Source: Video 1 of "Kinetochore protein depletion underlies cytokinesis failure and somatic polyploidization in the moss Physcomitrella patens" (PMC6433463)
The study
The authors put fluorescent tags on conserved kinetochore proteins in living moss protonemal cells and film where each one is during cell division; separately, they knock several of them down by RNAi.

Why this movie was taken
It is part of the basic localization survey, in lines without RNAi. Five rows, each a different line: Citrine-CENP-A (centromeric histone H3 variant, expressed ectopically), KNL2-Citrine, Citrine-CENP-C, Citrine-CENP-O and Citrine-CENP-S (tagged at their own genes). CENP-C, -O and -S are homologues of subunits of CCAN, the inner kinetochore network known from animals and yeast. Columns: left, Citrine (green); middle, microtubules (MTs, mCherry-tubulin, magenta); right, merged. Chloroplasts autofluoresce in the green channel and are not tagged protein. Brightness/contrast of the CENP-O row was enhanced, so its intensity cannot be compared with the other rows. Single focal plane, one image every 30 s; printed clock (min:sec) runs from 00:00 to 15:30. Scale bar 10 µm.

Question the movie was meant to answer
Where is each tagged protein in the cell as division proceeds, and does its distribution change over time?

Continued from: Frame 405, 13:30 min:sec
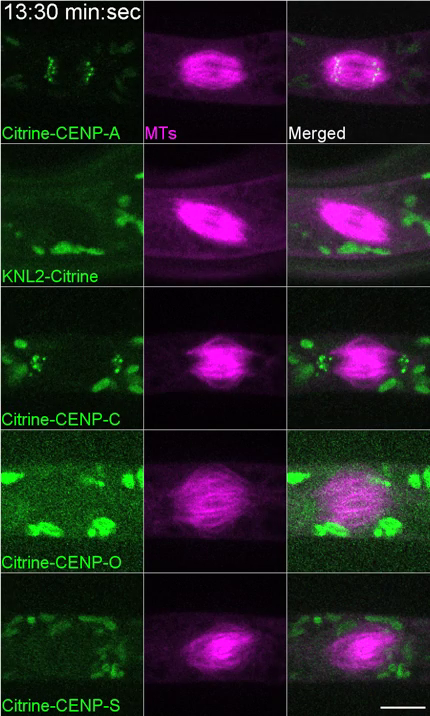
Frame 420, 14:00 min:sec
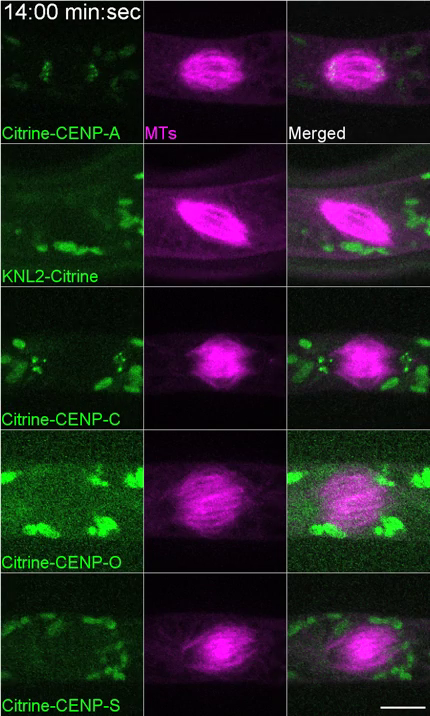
The CENP-A cell keeps pulling its sister centromeres apart at an almost unchanged rate: the rows go from about 8.5 to 10.5 µm apart, roughly 2 µm/min each. They now lie just inside the ends of a spindle that has not lengthened, again as expected if kinetochore fibres are shortening. CENP-A spots look dimmer, but on both sets at once, so focus or bleaching is more likely than loss from centromeres.

In the CENP-C cell, the sets barely separate further, now about 19 µm apart, and keep their spots. The outlying bundles that flanked the tubulin block now merge into it, making it rounder and more evenly filled. This probably reflects interzonal microtubules consolidating and new ones growing as the phragmoplast matures.

The CENP-O array draws in slightly, and a diffuse CENP-O patch holds beyond its end on the side of the original focus, probably around one chromosome set. The CENP-S array rounds up around a dense centre with curved outer bundles, favouring late anaphase. The KNL2 spindle lengthens again, by about 1 µm in 30 s, and keeps its tubulin-poor middle, so its anaphase is probably progressing. No discrete centromeric spots of KNL2, CENP-O or CENP-S resolve.

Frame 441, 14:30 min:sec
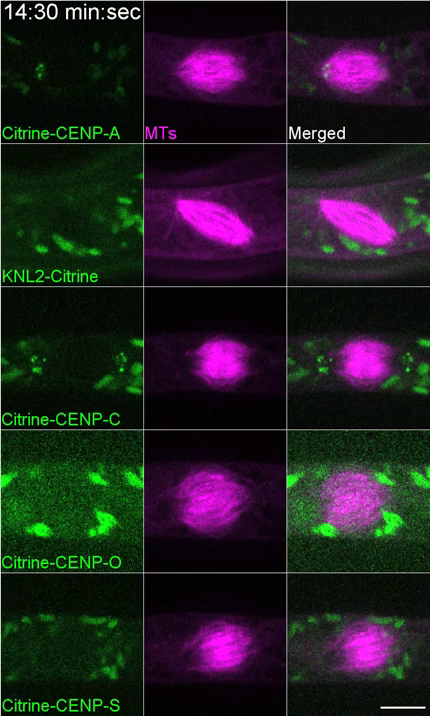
The CENP-A cell carries its sisters on toward the poles while its spindle begins to resemble the CENP-C cell's earlier late-anaphase array. The still-visible CENP-A set advances about 1.4 µm, at least keeping its earlier pace, and now sits at the spindle's very end. The opposite set has almost vanished from this plane. Because its partner stays clear, that is probably a tilt or focus shift rather than CENP-A loss; bleaching alone should dim both sets. Tubulin fills in between the sets and thins near the poles, probably as kinetochore fibres shorten and interzonal microtubules remain.

In the CENP-C cell, the sets reach about 19.5 µm apart with their spots retained, around a compact, early phragmoplast-like tubulin block.

The CENP-S array becomes blunter and denser, again as in late anaphase, while the CENP-O array frays, with fine microtubules reaching into the cytoplasm; the diffuse CENP-O patch persists beyond that array's end. In the KNL2 spindle, tubulin now fills the formerly poor middle while the array stays long, as happened between the sets in the CENP-A and CENP-C cells, so it is probably in mid-anaphase rather than metaphase. No centromeric spots of KNL2, CENP-O or CENP-S resolve.

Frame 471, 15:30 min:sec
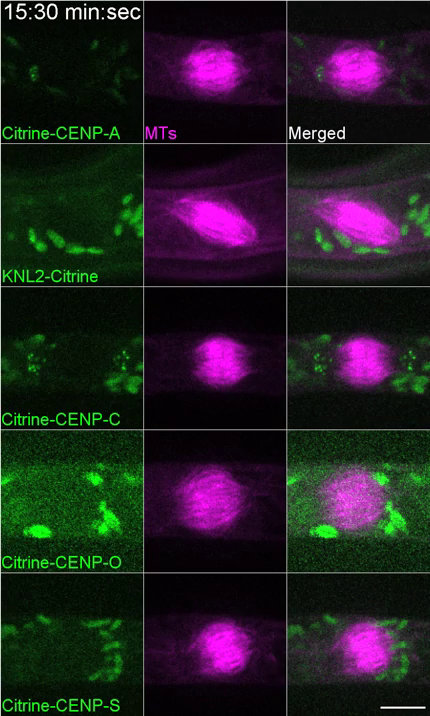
The CENP-C cell moves from chromosome separation toward building its division wall, and the CENP-A cell follows. CENP-C sets reach about 20–21 µm apart and their spots loosen and dim, by focus, bleaching or the start of CENP-C loss; in other work moss CENP-C is absent from kinetochores after M phase (PMC12526889). The tubulin block between them becomes as wide as it is long and develops a faint midline notch, possibly where the phragmoplast's two opposing microtubule halves meet. The visible CENP-A set advances another 1–1.5 µm beyond the shortening tubulin array, which fits continued kinetochore-fibre loss with interzonal microtubules kept.

The CENP-O and CENP-S arrays become rounder and more compact, as in late anaphase. In the KNL2 spindle, tubulin-poor pockets appear near both ends and the poles dim, as around the arriving chromosome sets in the CENP-C cell, so it is probably well into anaphase.

Within this plane, CENP-A and CENP-C remain centromeric from prophase through anaphase. CENP-O and CENP-S lose their nuclear pools around envelope breakdown. CENP-O then keeps a weak equatorial line that divides in anaphase, and one of its two parts persists as a hazy patch beyond the array; whether this is kinetochore or chromatin signal is unresolved. CENP-S and KNL2 show no centromeric signal. The movie ends before nuclei visibly re-form.

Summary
These moss cells build a spindle without centrosomes and use it to part sister chromosomes held at kinetochores. At 00:00 their nuclei are closed and microtubules converge on one side. The envelope barrier fails around 02:00–02:30, and microtubules invade mainly from that focus while CENP-A and CENP-C centromeres gather near it (03:00–03:30). The arrays become more even barrels, and by 05:30 paired CENP-C rows about 0.8 µm apart mark bi-oriented sisters, held for roughly four minutes. The CENP-C cell begins anaphase between 09:30 and 10:00 and the CENP-A cell just before 12:00; their sets move at about 3 and 2 µm/min each. The CENP-O cell enters anaphase around 10:30–11:00, judged by its splitting equatorial line and a matching tubulin-poor gap. By tubulin alone, the CENP-S cell probably follows near 12:00 and the KNL2 cell near 13:00. Polar tubulin recedes as microtubules persist or grow between the sets, and by 15:30 the CENP-C cell has a compact, widening, phragmoplast-like array.

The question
The movie answers largely. CENP-A and CENP-C both stay at centromeres from prophase through anaphase (00:00, 03:30, 08:00, 11:30, 15:30); CENP-A also loses a nucleoplasmic pool at envelope breakdown. CENP-S fills the prophase nucleus, disperses by 02:30 and never marks centromeres. CENP-O loses its nuclear shell at the same time but keeps a weak line across the spindle equator from about 04:30 to 10:30, which splits (11:30) and moves poleward. KNL2 is not detected at centromeres in any frame. In the same study's longer time-lapse (Video 2), KNL2 spots are clear in the interphase nucleus but vanish well over an hour before the spindle forms, so its absence here is probably a real stage change. Published accounts say only CENP-C among the conserved CCAN components localizes to moss kinetochores, and that it is absent after M phase (PMC12526889). One focal plane, chloroplast glow and one cell per line leave weak pools possible.

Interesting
1. The CENP-C sets end 20–21 µm apart, farther than the roughly 12 µm metaphase spindle. Kinetochore-fibre shortening, which my notes favoured for early anaphase, therefore cannot explain all the movement: after 12:00 the sets travel beyond the main tubulin mass. Interzonal pushing or motor transport on faint microtubules probably adds to it. I am fairly sure of the distance, unsure of the cause. Test: photobleach marks on spindle microtubules, and loss of midzone or minus-end-directed kinesins.

2. Centromeres first gather toward the microtubule focus, then all five spindles drift back away from it by 15:30, by about 1 µm to nearly 4 µm after 07:00. The shared direction makes stage drift less likely, and it could position the division plane. In moss gametophores, actin can displace the spindle when TPX2 is impaired, but no such motility was seen in protonemata (PMC9072379). My confidence is low to moderate. Test: track spindles against a fixed wall marker, with and without actin drugs.

3. CENP-O's line divides as centromeres do, and afterwards a hazy patch remains beyond the array. CENP-O tagged at its other end behaves the same way (Video 3), so a small pool probably stays on chromosomes or kinetochores; its link to kinetochores in particular is unproven. My confidence is moderate. Test: a brighter tag, z-stacks and a second-colour CENP-C in the same cell, with an untagged control imaged identically.

